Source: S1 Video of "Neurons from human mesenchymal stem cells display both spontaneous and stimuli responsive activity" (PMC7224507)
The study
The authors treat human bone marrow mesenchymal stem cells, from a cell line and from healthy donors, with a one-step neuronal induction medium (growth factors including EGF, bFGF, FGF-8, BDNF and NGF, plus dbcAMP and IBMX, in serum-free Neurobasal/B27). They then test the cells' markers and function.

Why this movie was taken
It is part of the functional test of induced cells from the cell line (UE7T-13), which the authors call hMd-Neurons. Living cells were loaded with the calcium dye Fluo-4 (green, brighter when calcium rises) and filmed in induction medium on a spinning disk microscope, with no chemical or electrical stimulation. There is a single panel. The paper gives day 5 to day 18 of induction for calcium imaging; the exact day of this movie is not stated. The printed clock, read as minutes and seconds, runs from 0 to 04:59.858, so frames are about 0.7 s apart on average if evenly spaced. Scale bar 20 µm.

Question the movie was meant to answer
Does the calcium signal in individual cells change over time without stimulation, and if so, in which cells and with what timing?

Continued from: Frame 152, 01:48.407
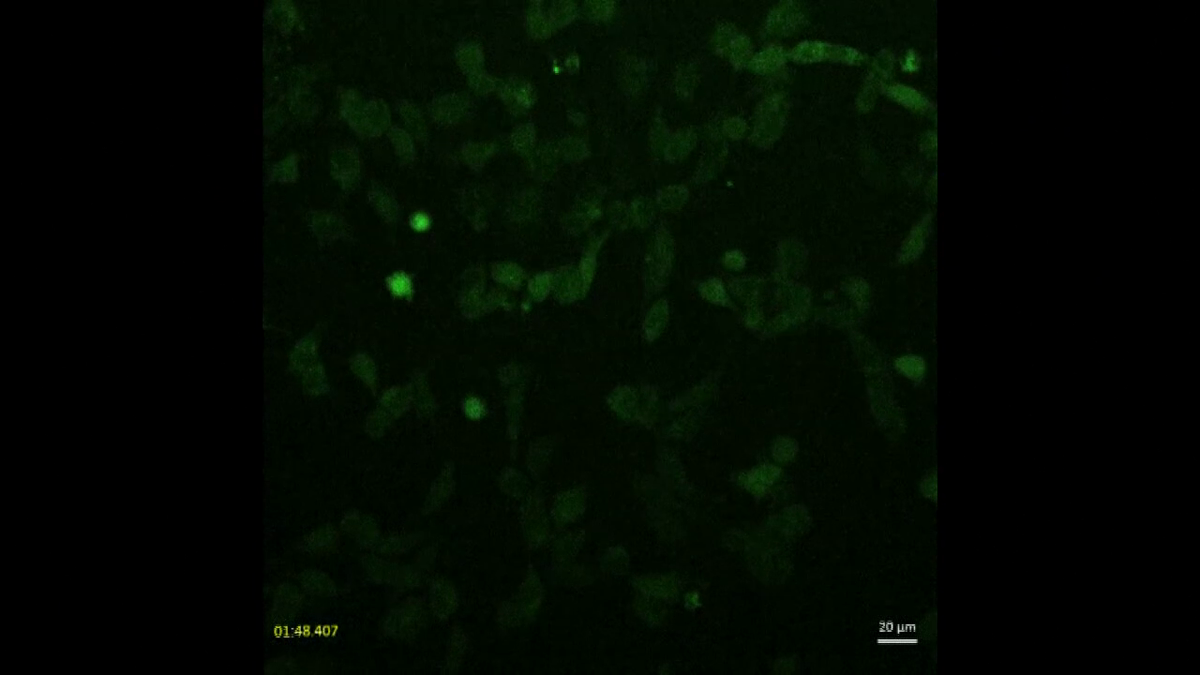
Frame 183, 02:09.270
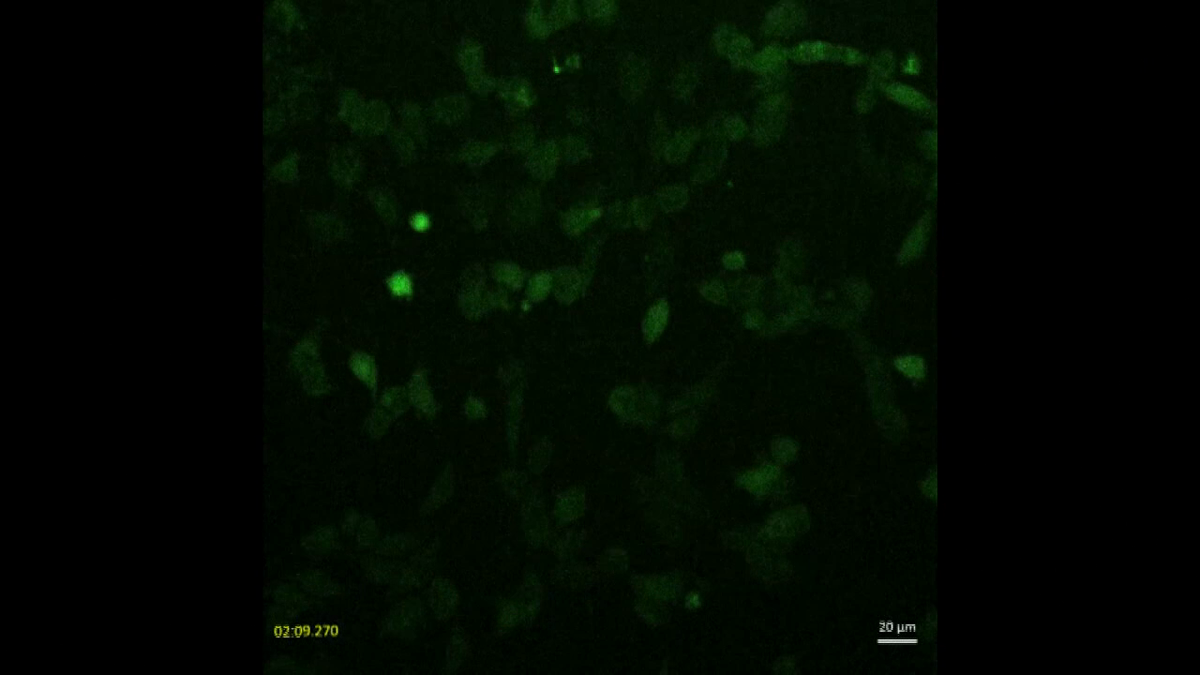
Cells keep passing through release and clearance separately, and the isolated round cell now completes its cycle. It holds high calcium to about 112 s, then clears most of it by 119 s, so a reversible rise of roughly 20 s needs no visible cell contact. The tapered cell and the leftmost right-cluster cell also recover, by about 119 and 123 s.

In the upper central group, one cell is up by 112 s and fades by about 123 s, while the neighbour against its lower side rises at about 119–123 s. This resembles the delayed sequence in the bottom pair. Slow recruitment by IP3 or ATP is possible, but with so many cells active, chance neighbours are expected too.

Near the centre, the long dim cell clears by about 123 s, and the spindle cell at its lower end then rises from about 122 s. These are single transients in two adjoining cells, another staggered pair. A cell above the left-of-centre cluster rises from about 123 s, and two lower-left cells are up by 129 s. The two compact bright cells still do not cycle, yet both have gained signal since the start while many resting cells dimmed. Slowly mounting calcium, continued dye loading or a focus change could each cause that.

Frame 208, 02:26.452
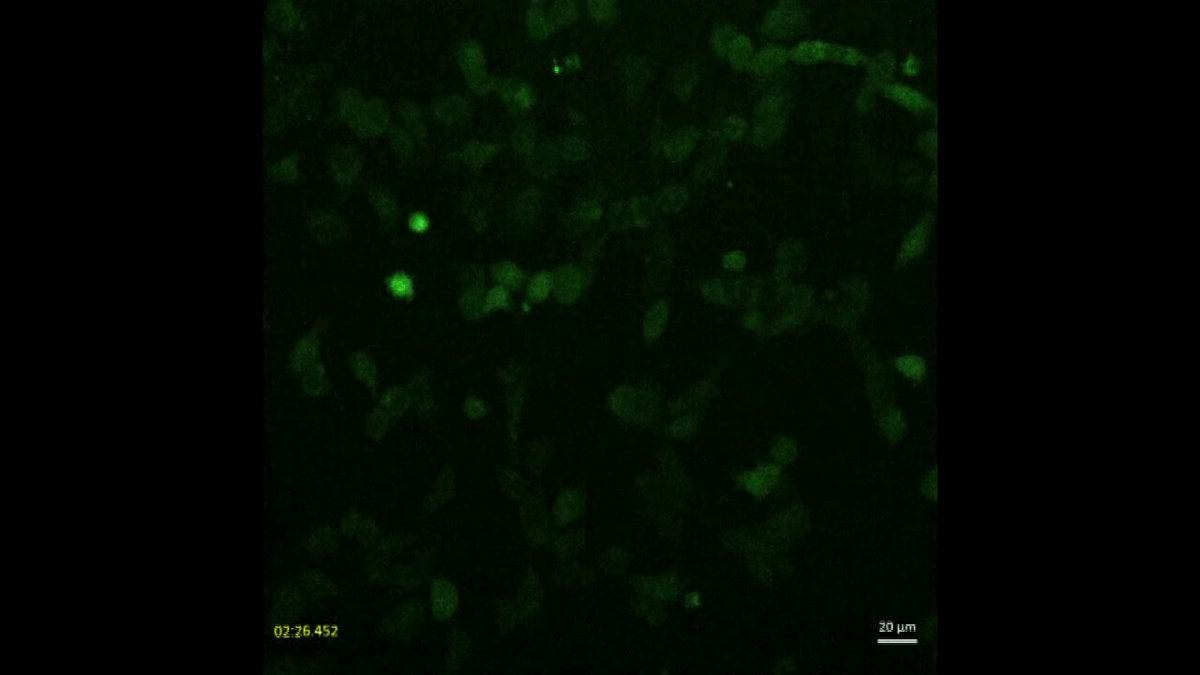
Some cells now release calcium a second time, while clearance ends several other transients. In the left-of-centre cluster, the small cell that fired near 50 s rises again, mostly after 144 s, and the upper central chain cell that fired near 79 s repeats at about 133 s. Roughly 95 and 55 s separate their rises, so stores have had time to refill. This time the cell touching the small one from above changes little, although the two rose together before; this weakens the case for strong coupling between them.

The two lower-left cells that rose almost together also recover within a few seconds of each other: the right one is fading by about 136 s, while the tapered one stays high to about 136 s and clears by 146 s. The cell above the left-of-centre cluster clears by about 137 s, and the central spindle cell falls more gradually between 133 and 144 s.

A cell in the upper middle completes a short cycle, rising at about 134–137 s and fading by 146 s. A bottom-left oval cell rises from about 143 s, and the lower part of the elongated right-hand group is bright near 146 s. The cluster's rightmost round cell, which peaked earlier at 90–93 s, brightens only slightly.

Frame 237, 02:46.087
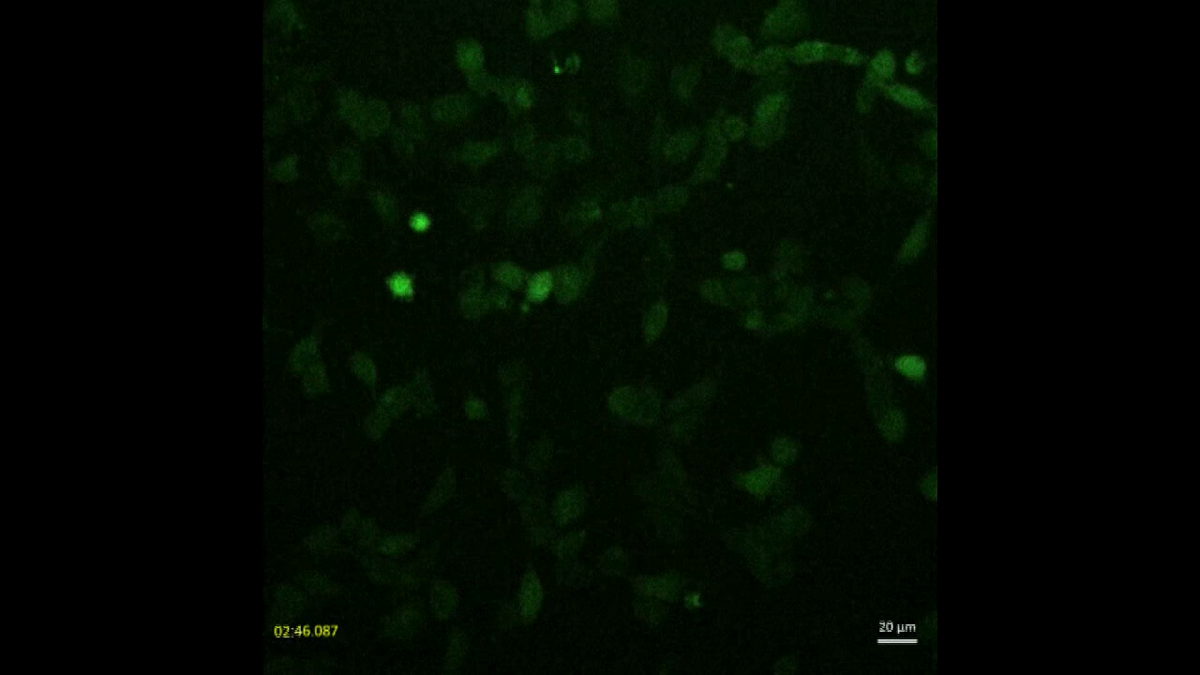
More cells are now releasing calcium a second time, and at very different intervals. The isolated round cell below the left-of-centre cluster, which cleared by about 119 s, is dim at 148 s, bright by 153 s and near baseline by about 160 s. Its first rise lasted roughly 20 s, so the same cell can recharge and produce a shorter transient without visible contact. Refilling of its stores between rises is likely; less release or faster pumping could explain the shorter one. The lower end of the elongated right-hand group fires again at about 162 s, only some 16 s after its rise at 146 s, so some stores recharge quickly or release only part of their load. The compact right-edge cell brightens again by 166 s, more than 100 s after its first rise. The cell just above the previously active oval one, below the upper right group, also rises, while that oval cell stays dim.

A tapered cell near the left edge peaks with the isolated cell but clears more slowly. They lie about 90 µm apart with quiet cells between, so this may be chance.

In the left-of-centre cluster, the small cell is falling through about 156 s as the adjacent oval cell starts its climb to a peak near 166 s. Delayed recruitment is possible, but so is an independent rise.

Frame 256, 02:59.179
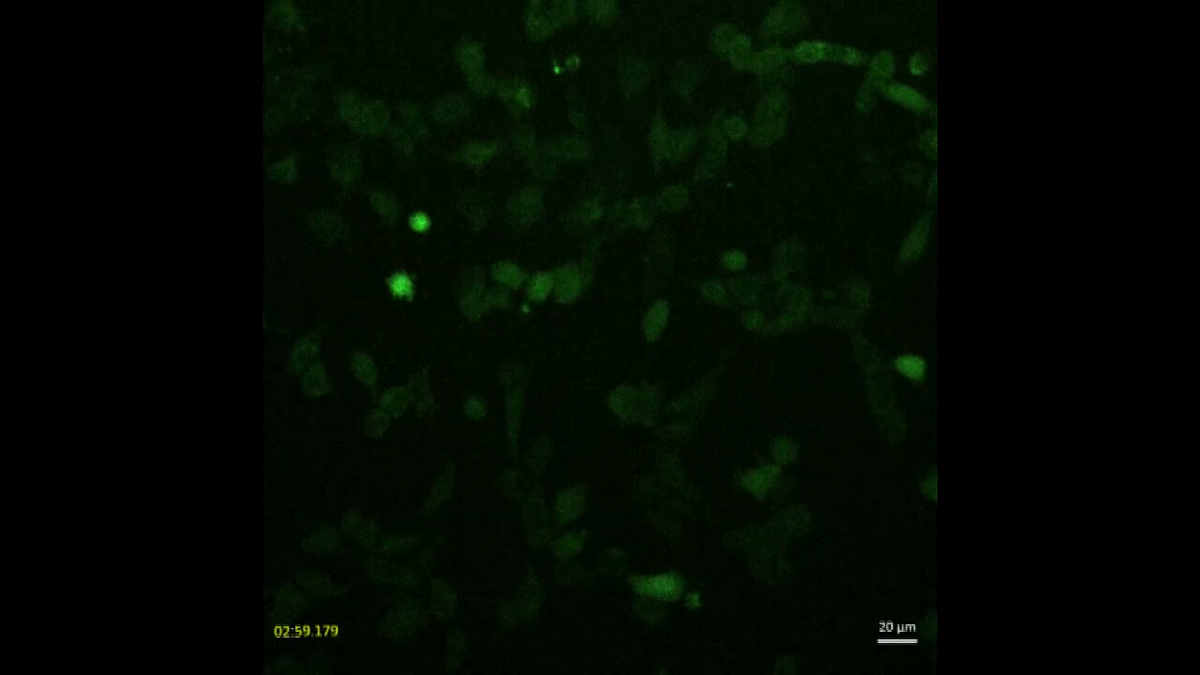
The upper cell of the bottom pair joins the cells that repeat their calcium release. It first rose at about 68–72 s, is dim at 168 s, raised by 173 s and high at 179 s. Roughly 100 s separate its two rises, far longer than the gap in the isolated round cell, so each cell probably sets its own recharge time. Its lower partner, which followed after about 7 s last time, is still dim, so that delay is not being reproduced.

A small cell about 50 µm away also rises by 173 s and then fades somewhat, while a dim cell lies between them, so a shared signal is uncertain.

The compact right-edge cell passes the peak of its second transient at about 170–172 s and is clearing by 179 s, so a strong responder can also cycle repeatedly. In the left-of-centre cluster, the bright oval cell loses about half its rise by 174 s and most by 178 s as its right-hand neighbour rises modestly, another staggered pair that fits delayed recruitment or chance. A spindle cell near the bottom, on its second transient, and the lower part of the elongated right-hand group also clear by then, and a tapered upper-middle cell switches on at the end.

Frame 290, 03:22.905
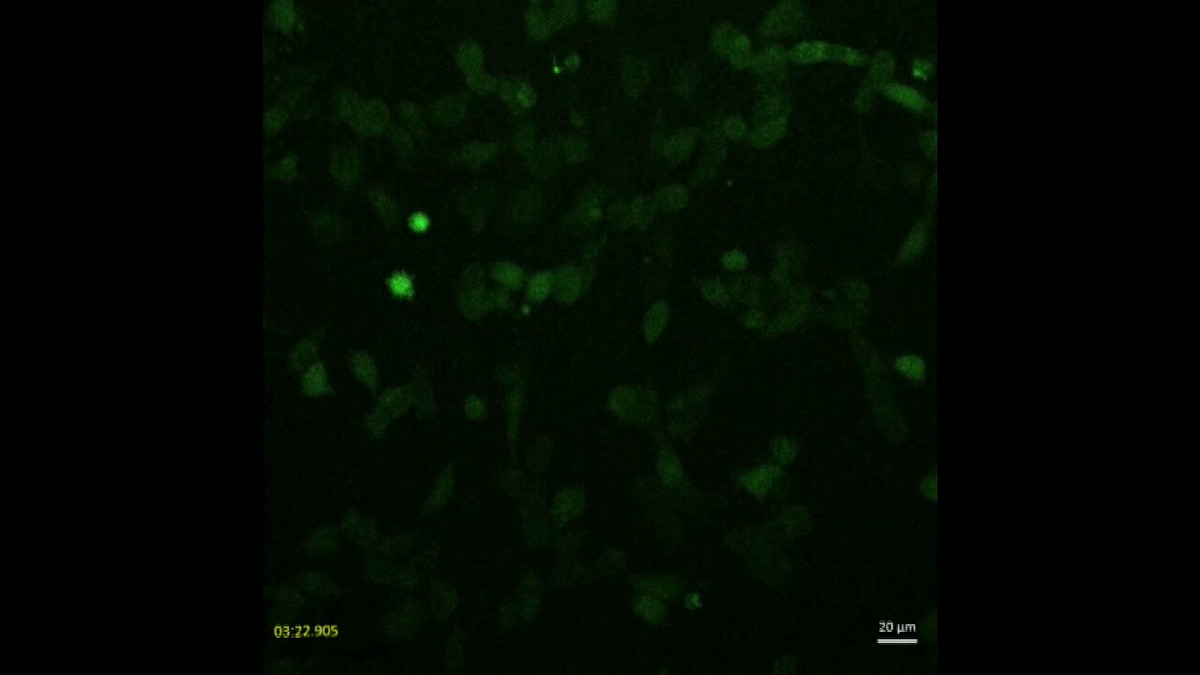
Repeat firing is now common, and the bottom pair again follows its upper-then-lower order, but much more slowly. The spindle cell near the centre fires a second time, rising sharply at about 179 s, peaking near 182 s and clearing by about 194 s, only some 50 s after its first transient. The long dim cell above it does not respond. The tapered cell below the left-of-centre cluster, the one that fired at about 60 s, rises from roughly 183 s, peaks around 191 s along its body and narrow process, and is nearly clear by 203 s. Its two transients are about two minutes apart, while the isolated round cell close by barely changes, so this release is probably cell-autonomous.

In the bottom pair, the upper cell clears mostly by 191 s. Its lower partner rises only at about 200 s, some 26 s after the upper cell, against about 7 s before. So variable a lag weakens direct gap-junction coupling; slow recruitment or independent firing remains possible.

Elsewhere, an upper-middle tapered cell clears by about 191 s, an upper left-centre cell repeats near 187 s, and a left-edge cell and one below the larger round central cell switch on at the end.

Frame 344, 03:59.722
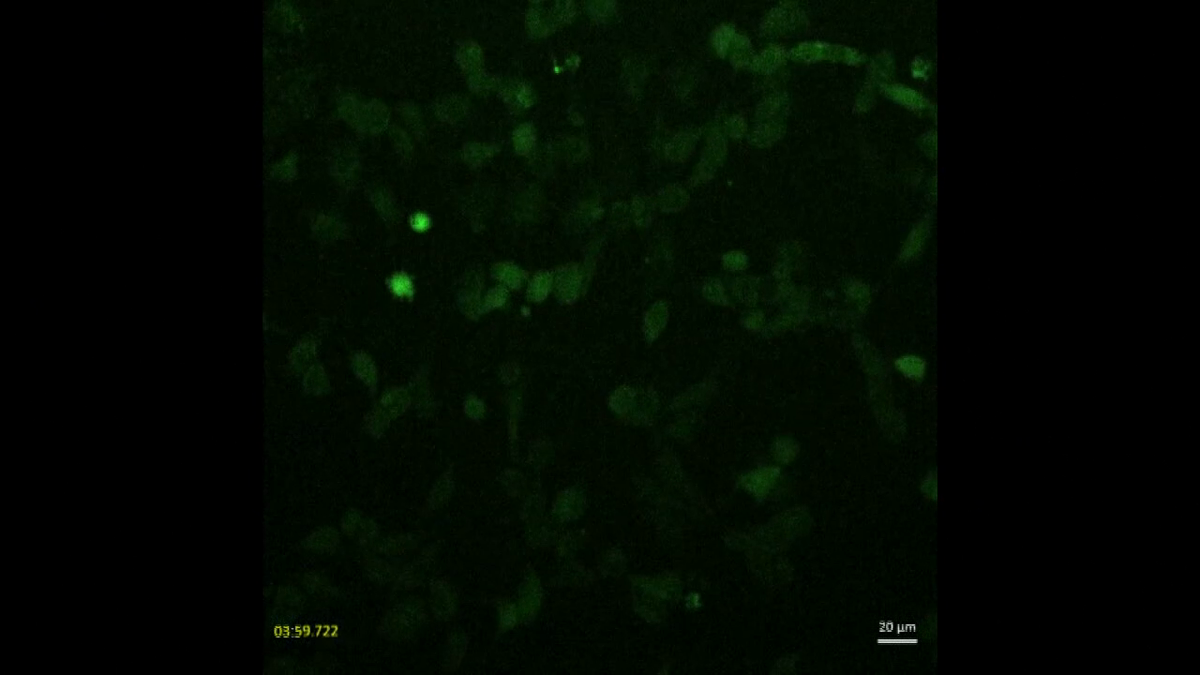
Brief calcium transients keep passing between scattered cells, while each cell sets its own timing and duration. The left-edge cell and the one below the larger round central cell both clear by about 215–221 s, and the lower cell of the bottom pair also recovers. A lower-left spindle cell is raised around 209 s. Many other responders are repeats: the tapered lower-left cell that fired near 132 s peaks again at about 217 s, and the upper-left cell that fired near 26 s returns at 221 s, after almost 200 s. All fade afterward, as expected when pumping outlasts release or entry.

Near the bottom, left of the pair, the spindle cell is up by 228 s and fading at 240 s, when the smaller cell touching it below reaches its peak. Yet in their previous cycle the smaller cell fired first, near 136 s, and the spindle followed near 164 s. A reversed order and changing lag point to two cells cycling independently.

By 240 s, single cells in the left-of-centre cluster, upper left-centre and upper right group have newly switched on. They are at least 80 µm apart with dim cells between, so a wave is unlikely. The isolated round cell stays near baseline, so its short earlier repeat did not start a regular rhythm.

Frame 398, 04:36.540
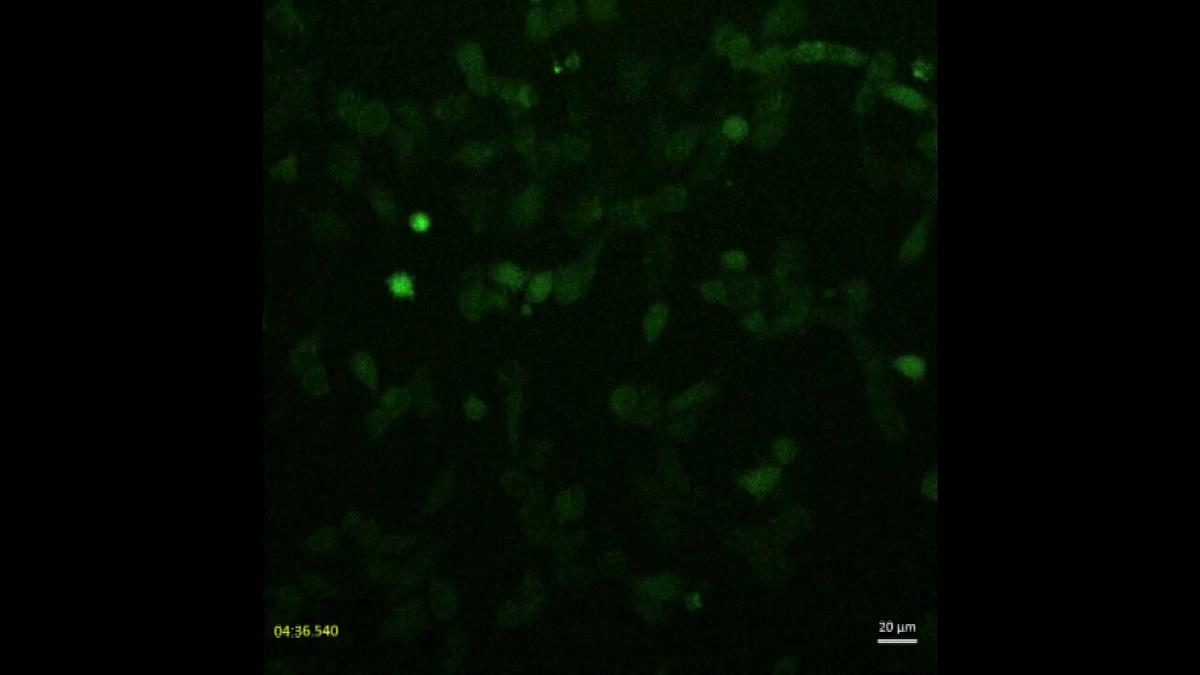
Single cells are still recharging and releasing calcium nearly five minutes in. The spindle cell near the centre rises a third time by 246 s, peaks near 250 s and clears gradually to about 270 s. Its first two transients peaked near 131 and 182 s, so its intervals are about 50 and 70 s; the quiet gaps probably include store refilling. The long dim cell at its upper end brightens slightly later, near 257 s, whereas in the first round it fired before the spindle and at 182 s not at all. Their contact therefore shows no fixed direction of spread.

The small round cell below the upper right group, which fired near 49 s, stays dim until about 272 s and is bright by 276 s while its neighbours remain dim. Such different intervals argue against a shared pacemaker.

The three scattered cells that switched on by 240 s, and the staggered pair near the bottom, clear mostly by 252 s without recruiting a spreading wave. A cell touching the upper right responder rises as that one falls, another staggered neighbour. An elongated cell beside the larger round central cell brightens at the end. The branched process at the left edge lights up again around 258–272 s, a second transient.

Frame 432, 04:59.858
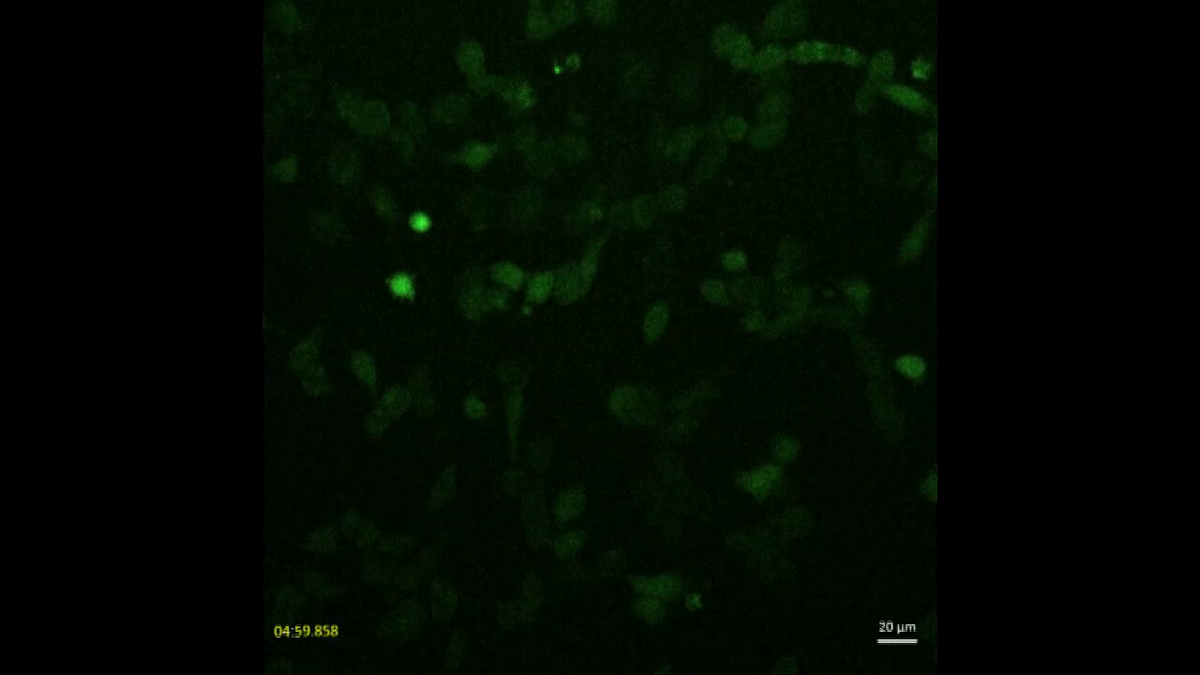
Spontaneous calcium cycling continues to the end, and the bottom pair now repeats its order for a third time. The upper cell is low at 283 s, high by 288 s and fading by 300 s, when the lower cell has become clearly bright. Its onset is about 110 s after its last one, and the partner's lag of roughly 11 s falls between the earlier 7 and 26 s. Slow recruitment by IP3 or ATP could produce this, but so could two independent cells with similar intervals of 100–120 s. With dozens of touching pairs in the field, one such run is not surprising, and the neighbouring spindle pair reversed its order.

The round cell below the upper right group clears between about 280 and 288 s, and the elongated cell beside the larger round central cell recovers by about 292 s. An upper left-centre cell then rises gradually, and the tapered end of the left-of-centre cluster brightens last.

Most activity therefore remains asynchronous. These slow transients show active calcium handling, but do not establish neuronal firing. The two compact bright cells never cycled; they only gained signal slowly.

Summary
These induced marrow stromal cells raise cytosolic calcium without a stimulus, then clear it. About three quarters of roughly 120 cells sampled show at least one Fluo-4 transient, and over half of those repeat. Most last about 8–18 s at half height (median 11 s), usually rising faster than they fall, sometimes after a slow foot. This fits channel-driven release or entry followed by slower pumping, probably with IP3-driven store release, although the source was not tested. Some cells were already recovering as filming began, and activity then shifted among scattered cells until 300 s, while most stayed dim at any moment. A compact right-edge cell peaked near 58 s, cleared, and fired again near 170 s. An isolated round cell peaked at about 111 s and, more briefly, at 153 s, so visible contact is not required. The central spindle cell fired near 131, 182 and 250 s. No wave or common rhythm crossed the field.

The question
Yes, calcium changes over time in individual unstimulated cells, and most sampled cells take part. The right-edge cell is high at 56.453; the isolated round cell is high at 01:48.407 and low at 02:59.179, when the upper bottom-pair cell is high; by 04:59.858 its lower partner has risen. Timing is asynchronous: repeat intervals run from about 16 to 230 s (median near 115 s), and touching neighbours fire close together in time no more often than expected by chance. The movie cannot show whether these are neuronal events, because it has no blocker or electrical recording. A companion movie of uninduced stem cells shows no transient of comparable size, but its cells are flatter, denser, dimmer and bleach strongly, so it is a weak control. In other work about 81% of undifferentiated human stem cells on glass oscillate spontaneously [PMC4203723].

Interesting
The bottom pair fired upper-then-lower three times, with lags of about 7, 26 and 11 s. Slow recruitment is possible, since ATP signalling is thought to start such oscillations in stem cells through IP3 [PMC5397732]. Confidence is low: randomly shifted timings produce such a run somewhere in the field about one time in five, and a nearby touching pair reversed its order. Apyrase or purinergic blockers and gap-junction blockers would test it.

Cells differ widely in repeat interval, and even one cell can vary, as the isolated cell's shorter second rise shows. Store refilling and pumping probably set these values cell by cell; confidence is moderate. Thapsigargin, an IP3-receptor blocker, calcium-free medium and tetrodotoxin would separate the sources, with uninduced UE7T-13 cells as control.

Two compact cells never cycled, one with a spiky outline, yet gained signal slowly (about 65% and 30%) while many resting cells dimmed. They could be stressed cells accumulating calcium, or simply taking up dye or shifting in focus; confidence in stress is low. Ratiometric Fura-2 with annexin V and propidium iodide would distinguish these.

